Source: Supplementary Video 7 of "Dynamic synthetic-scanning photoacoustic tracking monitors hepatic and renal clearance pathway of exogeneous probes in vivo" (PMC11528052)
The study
The authors use photoacoustic tomography (laser excitation, full-ring ultrasound detection) to follow injected drugs and probes through the liver and kidneys of living, anaesthetised mice.

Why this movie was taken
It belongs to a comparison of mice with no, mild or severe acute kidney injury. This nude mouse is from the severe group (cisplatin, 20 mg/kg, 3 consecutive days). Human IgG labelled with the dye ICG was injected into the tail vein and imaged at 780 nm. A single cross-section of the trunk at kidney level is shown. Grey is endogenous signal; the blue-to-red overlay, labelled "Drug concentration" (0 to 1), is signal change from the pre-injection baseline, with low values thresholded out. Scale bar 2 mm. The printed clock runs from 00:00 s to 28:12 s; its format is unclear and it may be playback time (the paper's IgG imaging spans 120 min).

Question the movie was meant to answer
Where and how does the labelled IgG signal change over time in a mouse with severe kidney injury?

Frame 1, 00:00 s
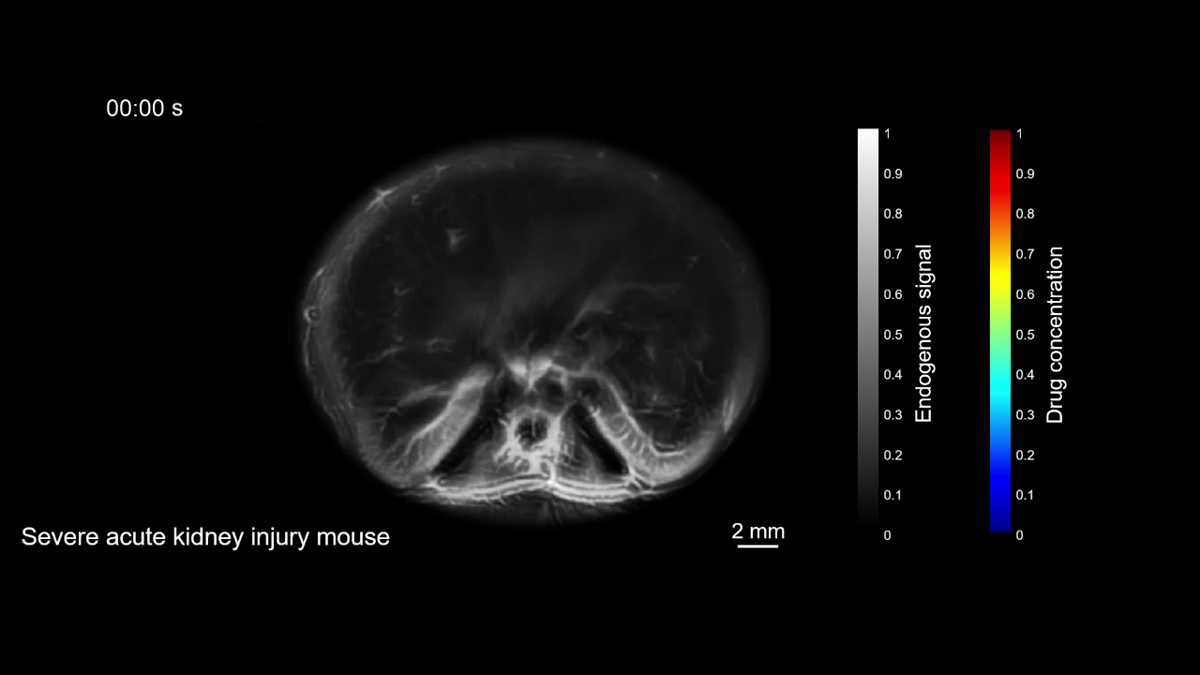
The kidneys and the blood supplying them are at baseline here, before any labelled IgG registers: no overlay exceeds threshold anywhere in the section. Haemoglobin probably supplies most of the endogenous contrast at 780 nm, so it outlines blood-rich tissue. It shows the vertebra around its canal, the skin and back vessels, and two oblique, vascular bands flanking the spine, which are probably the kidneys. The paired bright structures just ventral to the spine may be the great vessels. The dim ventral region holds other abdominal organs, which I cannot assign securely.

Normally, glomerular endothelium, basement membrane and podocytes largely keep IgG (about 150 kDa) in plasma, and proximal tubules retrieve the little protein that passes. FcRn recycling prolongs IgG's life in circulation, while free ICG is taken up by hepatocytes and excreted in bile.

Cisplatin is known to enter proximal tubule cells, notably through OCT2, and injure or kill them, lowering filtration and provoking inflammation and vascular damage. The experiment asks whether such kidneys accumulate or retain the label. A rise could reflect labelled blood, leak into the interstitium, or passage into tubules; ICG signal alone cannot separate these or prove the IgG is intact. This grey anatomy alone does not reveal the injury.

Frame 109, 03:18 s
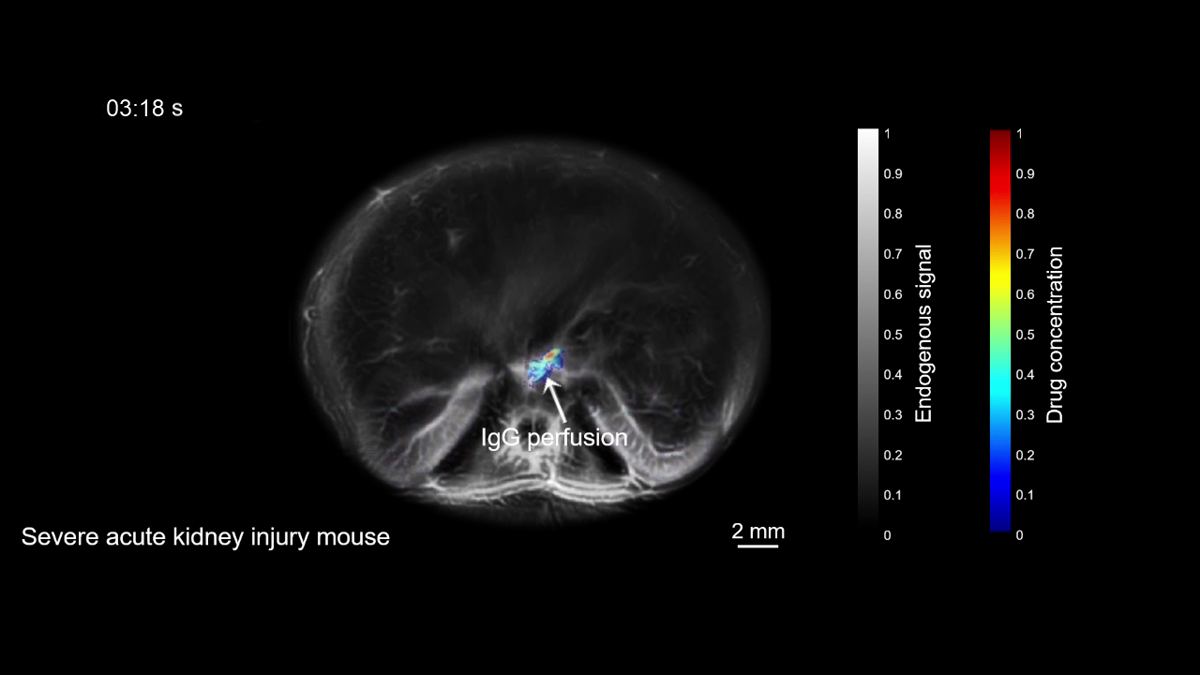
Labelled IgG has probably reached the great vessels ventral to the spine. Faint specks cross threshold along a vessel and one kidney from about 02:18; by 03:18 signal is confined to a midline patch marked "IgG perfusion", with a small core near 0.8. Tail-vein blood returns through the vena cava, passes the heart and lungs, then reaches the aorta and renal arteries. Either great vessel could hold this patch, since the mouse's left and right are not given.

Between these times both kidneys light up twice, probably for different reasons. At 03:00 the whole section brightens together and weak signal speckles both kidneys, as a change in laser energy or blood volume could cause. At 03:06 the spine, back and kidneys shift ventrally by about 0.5 mm, probably with a breath, and lines reaching about 0.8 trace the inner cortical border and hilar vessels. Both patterns are gone by 03:18, so neither is label taken up and then cleared.

The mouse made the same excursion at 01:12 without any overlay. Overlay was therefore probably not being drawn then, and the blank early section is not a measured absence of label. Neither kidney yet shows sustained retention. The clock advances as seconds and video frames (30 per second), which alone does not prove it is physiological time.

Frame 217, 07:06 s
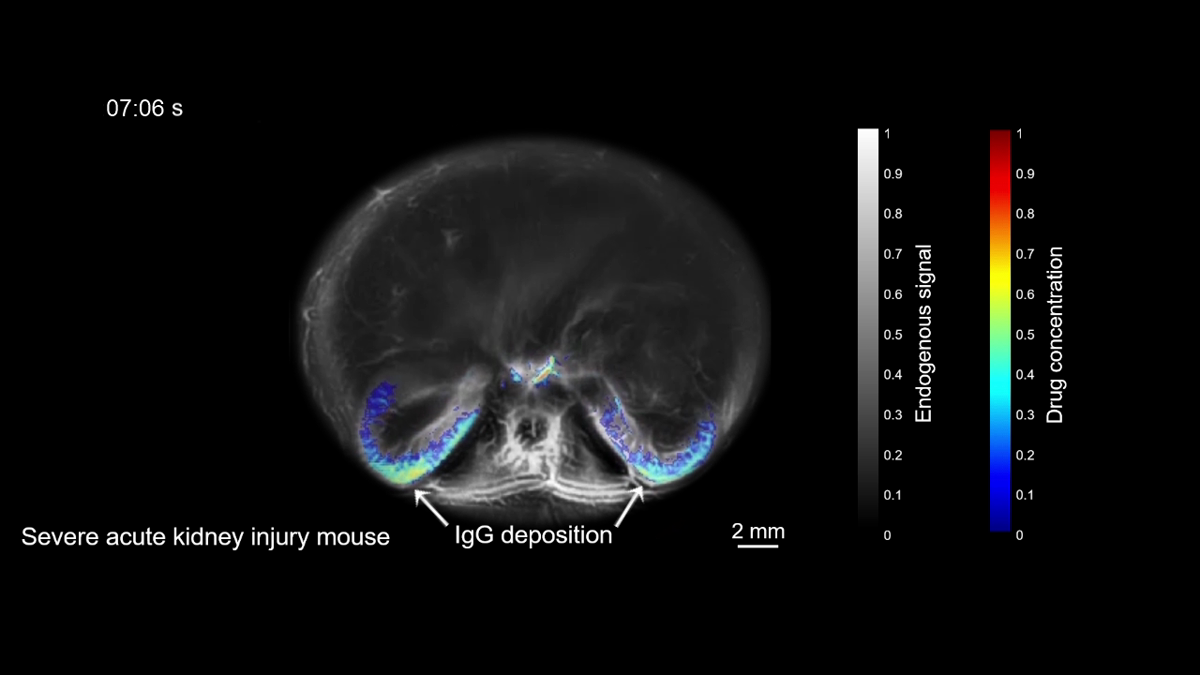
Both kidneys now show label in their cortex while the patch in the great vessels shrinks. The midline patch persisted to about 06:00, then thinned to a streak and a few specks. Border lines flashed in both kidneys at 04:12-04:18 with another probable breath and vanished; lasting signal appeared in both from about 06:06 and by 07:06 filled a continuous curved rim near 0.5. Growth between breaths, on both sides, makes motion unlikely. The last step is only partly label: between 07:02 and 07:06 the rim triples in one kidney and nearly doubles in the other while vertebra, back muscle and abdomen brighten together, so a rise in overall signal probably pushed weak label over threshold.

The rim curves laterally around a dark interior, so the oblique bands I called the kidneys are probably only their spine-facing portions.

A great vessel that fades as the cortex fills is what a first pass of labelled blood would look like, so plasma in cortical vessels is the simplest reading. After free ICG injection in mice, photoacoustic signal in the kidney and other organs also peaks within about 30 s (PMC5909364). Filtration with tubular uptake, or leak from peritubular capillaries, could add to it. "IgG deposition" is the authors' label; dye-bearing fragments would look identical. The dorsal maximum may partly reflect better light delivery near the skin.

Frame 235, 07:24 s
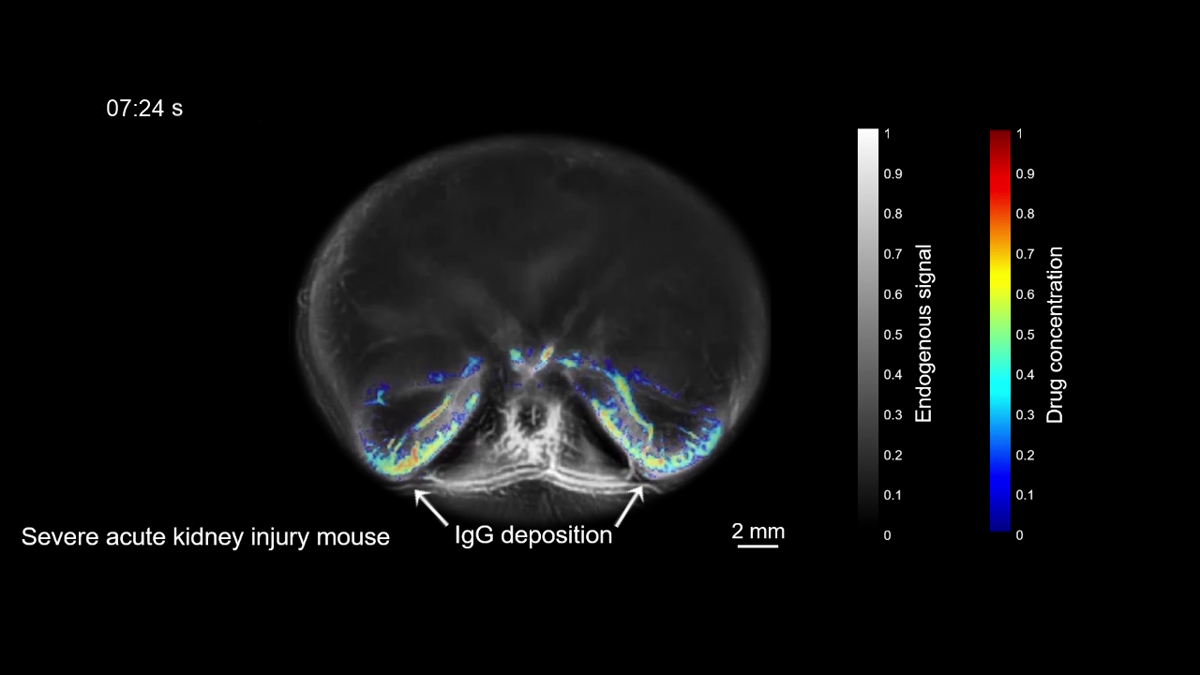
Both kidneys probably hold an unchanged cortical load of label here, and the animal itself has just moved, most likely with a breath. Until 07:22 the cortical rim stayed in place and kept roughly its earlier strength, apart from a brief dip, mainly in one kidney. Then, almost at once, the rim broke into thin lines along the outer and inner cortical borders, short streaks pointing into the kidney, and traces along the hilar vessels, peaking near 0.7–0.8.

It is tempting to read this as label entering medullary tubules or vessels. However, the endogenous anatomy changed in the same step: the trunk outline and vertebra look different, and fine abdominal vessels disappeared. The diaphragm pushes the kidneys along the body axis, so a different level of kidney is probably being compared with the baseline, creating false differences wherever blood-rich borders shift. The resemblance to the tracing near 03:00 strengthens the motion explanation for that event. Some real label may lie beneath, but these peaks cannot be taken as new uptake.

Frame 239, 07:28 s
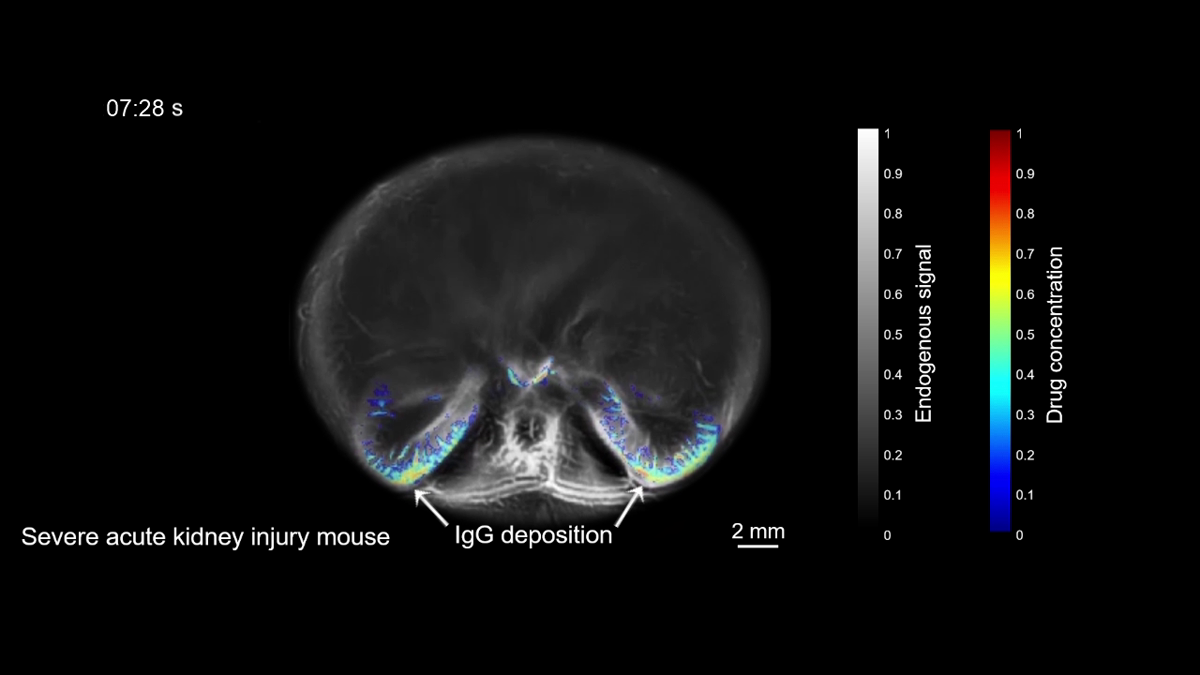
Both kidneys again show label concentrated in the outer cortex, so the cortical load survived the body movement. Within four video frames, the lines along the inner cortical border and most of the hilar tracing dropped out, while fine abdominal vessels reappeared and the trunk and vertebra changed shape again. Label cannot plausibly leave two borders together that abruptly, which supports my reading of those lines as displacement, with the kidneys now sliding back toward their baseline level.

The cortex that remains is strongest at the dorsal curve, near 0.6–0.7, and sends short streaks inward. Cortical radial vessels and medullary rays both run this way, so label may follow blood vessels, leak beside them or lie in tubules; residual misalignment could also sharpen such edges. The spine-facing cortex is patchier, especially in one kidney. The great-vessel signal now forms a thin V along their borders, probably partly motion, so I would not call it a new wave of perfusion.

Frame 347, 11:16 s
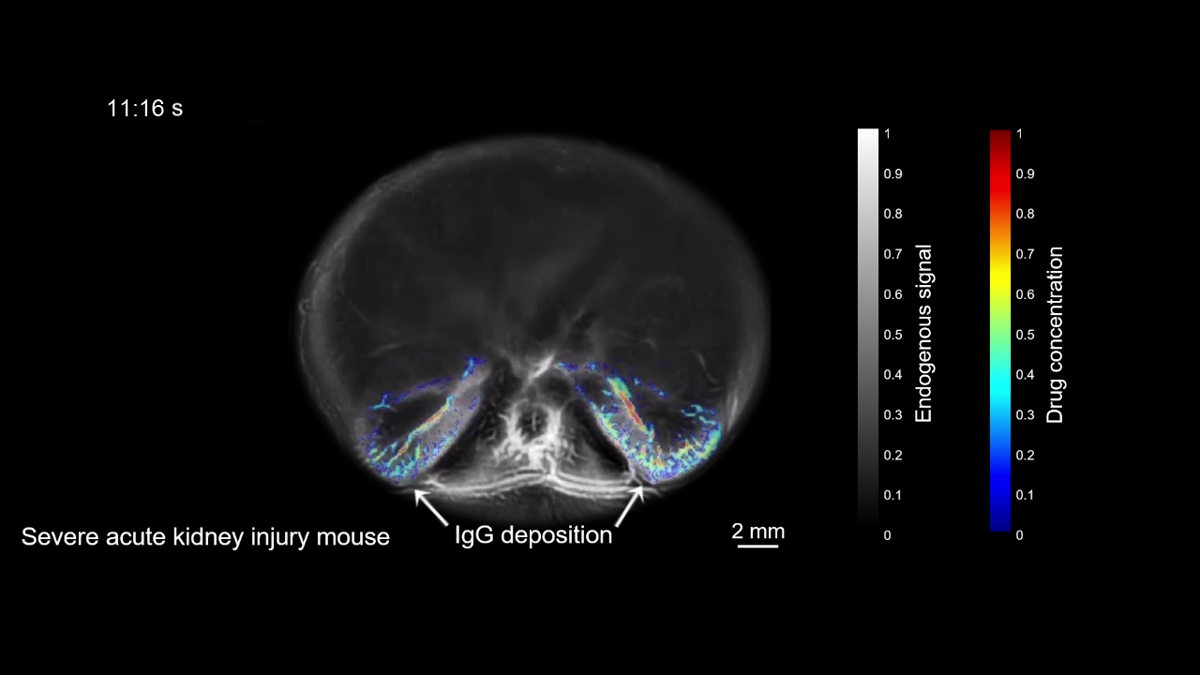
Both kidneys reach their fullest cortical rim in this interval, and then one begins to lose it faster than the other. Their apparent surge needs caution. At 08:16 both rims jump from about 0.5 to about 0.8 in one step, and the great-vessel overlay disappears in that same step, while the anatomy and tissue brightness hardly change. The vessel underneath is still brighter than it was before label. The overlay was therefore most simply redrawn on a new scale, so this is neither a burst of uptake nor clearance from plasma.

Between breaths, the fullest rim stays about 93% above threshold in both kidneys to 08:28. By 10:22-11:14 that falls to about 64% in one and 81% in the other.

Inner-border lines near 0.9 belong to breaths, as at 10:10 and 11:16. In one kidney a similar line reached about 0.8 at 03:06, before any lasting cortical label, so they do not show flow toward the medulla.

These excursions recur every 1.2-1.8 s of playback, or 33-50 per minute. Deeply isoflurane-anaesthetised mice breathe at about 40-45 per minute (PMC10769950), so the images are probably consecutive and the clock close to real time. The rim would then have formed within seconds of the vessel signal, which fits labelled blood filling and leaving the cortex better than slow tubular trapping.

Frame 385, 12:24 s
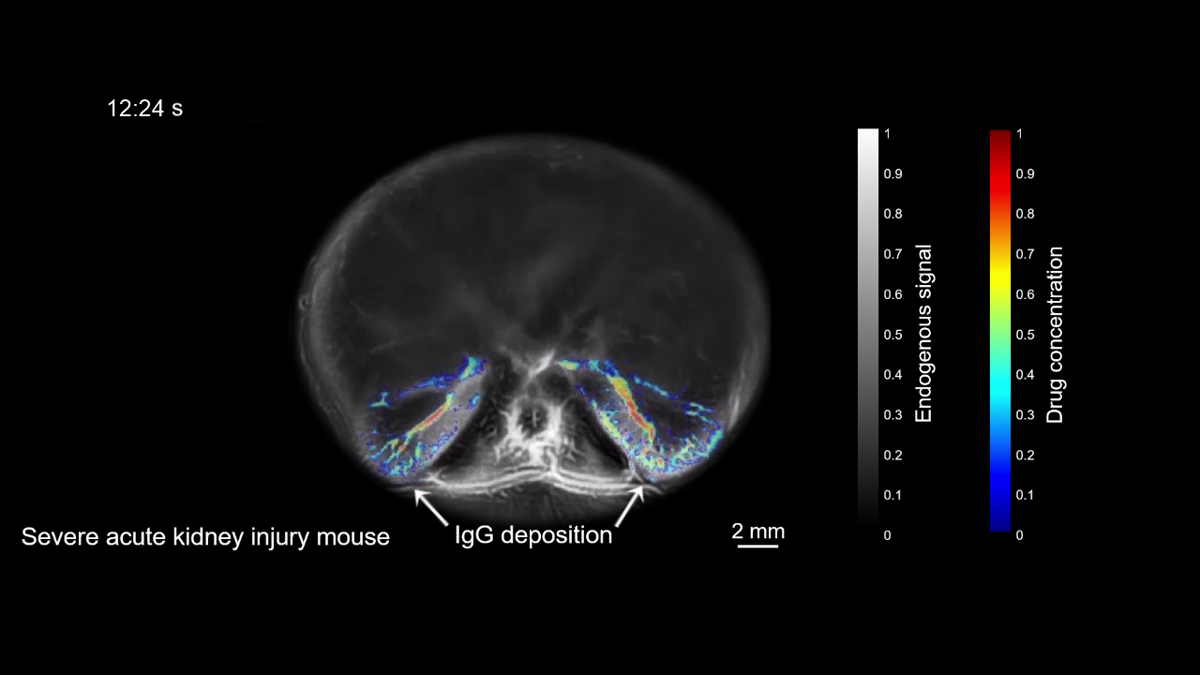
Both kidneys still hold cortical label, but both hold less than before, so the fading seen by 11:16 continues. Between breaths, the part of the fullest rim still above threshold falls from about 64% to 55% in one kidney and from 81% to 61% in the other. Label leaving with the blood that carried it would do this; a slow drift in kidney level or a fall in overall signal could contribute.

A faster swing sits on top of this. At 12:00 the dorsal cortex of one kidney reaches about 0.7-0.8 with radial streaks in both, and by 12:04 it weakens sharply. The vertebra, back muscle and flank dim at the same moment without a change of posture, so a drop in overall signal is a better explanation than clearance or displacement.

At 12:24 another probable breath brings back inner-border lines near 0.8-0.9, broader and longer than at 11:16, with stronger hilar tracing. The abdominal anatomy also departs further from rest than at 11:16, so a deeper excursion accounts for the stronger lines. Transport toward the medulla is unproven. Partial cortical retention with slow loss is the safer reading.

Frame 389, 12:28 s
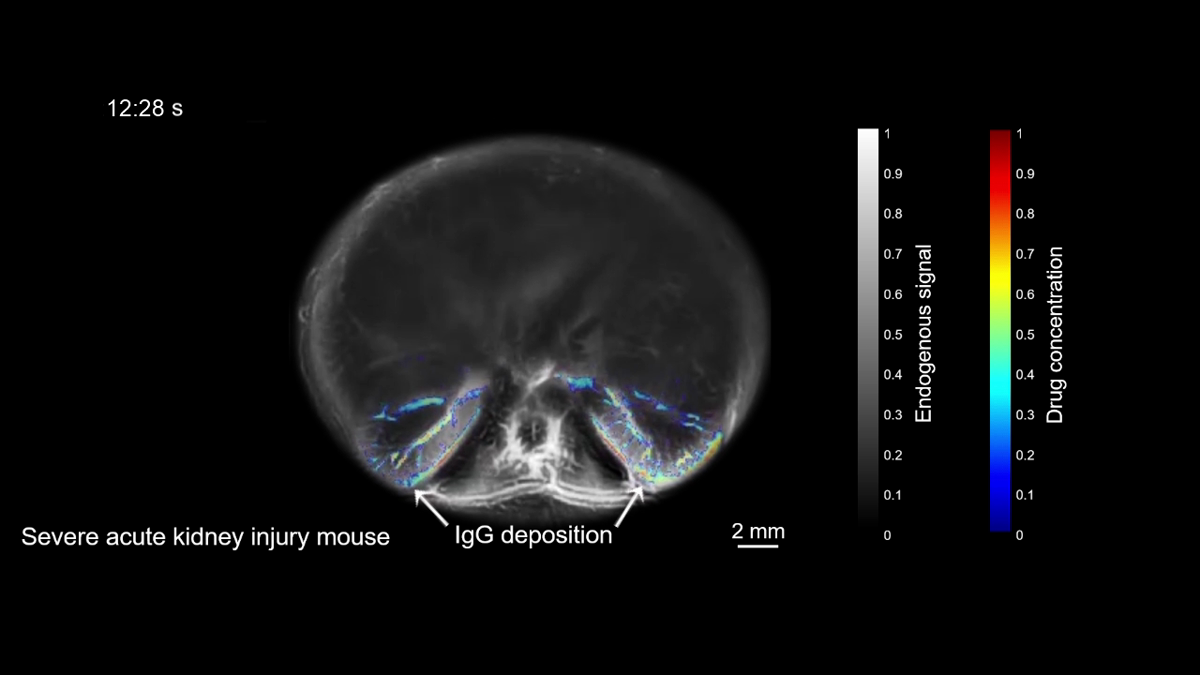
Both kidneys have moved toward the back within four video frames, probably as a breath reverses, while the label they hold probably changed little. The vertebra and back skin travel with them, about 0.6 mm against 0.55-0.75 mm for the kidneys, so the whole dorsal trunk shifts rather than the kidneys alone. At the same time the inner-border lines weaken to about 0.5-0.6 and fragment in one kidney, hilar tracing shrinks, and a thin line near 0.8-0.9 appears along the spine-facing outer border of both.

The kidneys also overshoot. The outer border ends about 0.3-0.45 mm behind its resting place, while the spine passes its own by only about 0.15 mm. Blood-rich cortex now occupies places that were darker at baseline, which is what would light the outer face. Label could hardly leave the inner cortex and collect under the capsule on both sides so quickly, so this line is no sign of subcapsular leakage, and the case for corticomedullary transport at 12:24 weakens further.

The dorsal and lateral cortex stays labelled, patchily and mostly in one kidney, so some cortical retention still stands.

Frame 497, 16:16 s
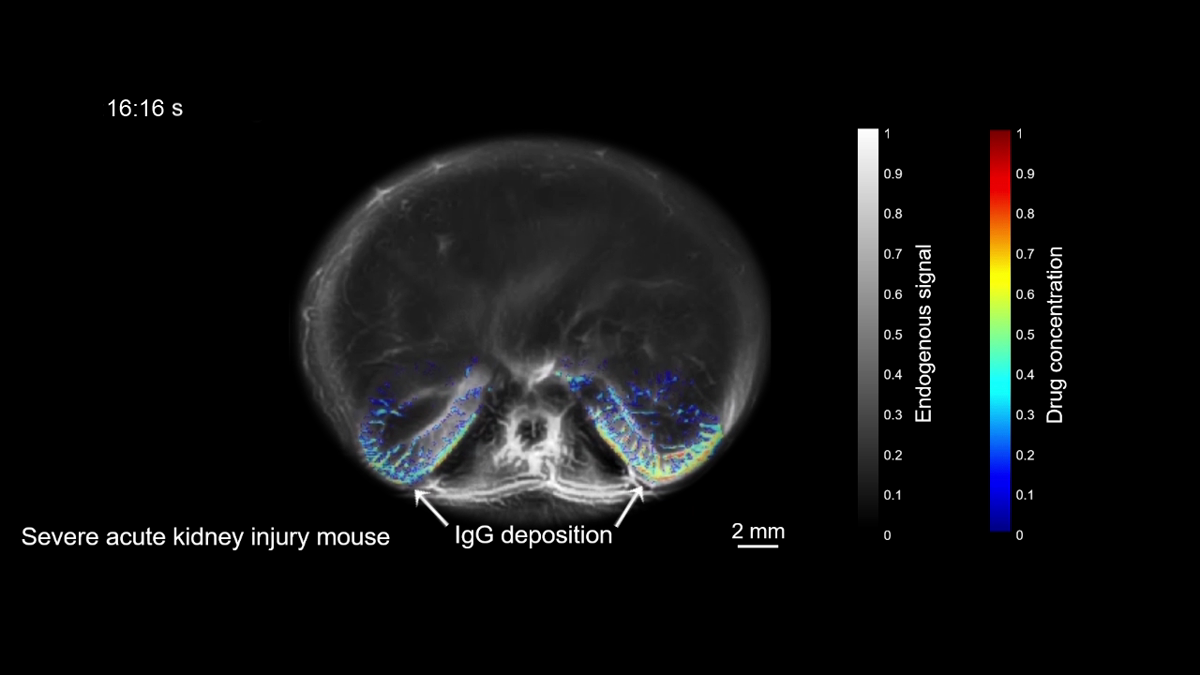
One kidney keeps losing its cortical label over this interval while the other levels off. At rest between breaths, the weaker kidney keeps about 41% of its fullest rim above threshold at 13:08-13:28 and about 33% by 15:24-16:16. The stronger kidney stays near 50-55%, its dorsal cortex mostly near 0.6-0.8. Slow washout of labelled blood from one cortex fits, and retention in the other could be labelled blood, interstitial leak or tubular uptake.

The difference between sides need not be injury. The flank beside the stronger kidney has grown nearly 50% brighter than before label, the opposite flank only about 10%, so light delivery or body shape has probably shifted toward that kidney and could hold its signal up.

The recurring, evenly spaced streaks look like real cortical architecture: probably radial vessels or the peritubular tissue beside them, or labelled tubules.

The inner-border lines return near 0.8-0.9 at 14:04 and 15:10, mainly in one kidney, but vanish after each breath. Since they do not build up steadily, displacement remains the better explanation than flow toward the medulla. The faint specks inside the kidneys lie near threshold and do not establish medullary entry.

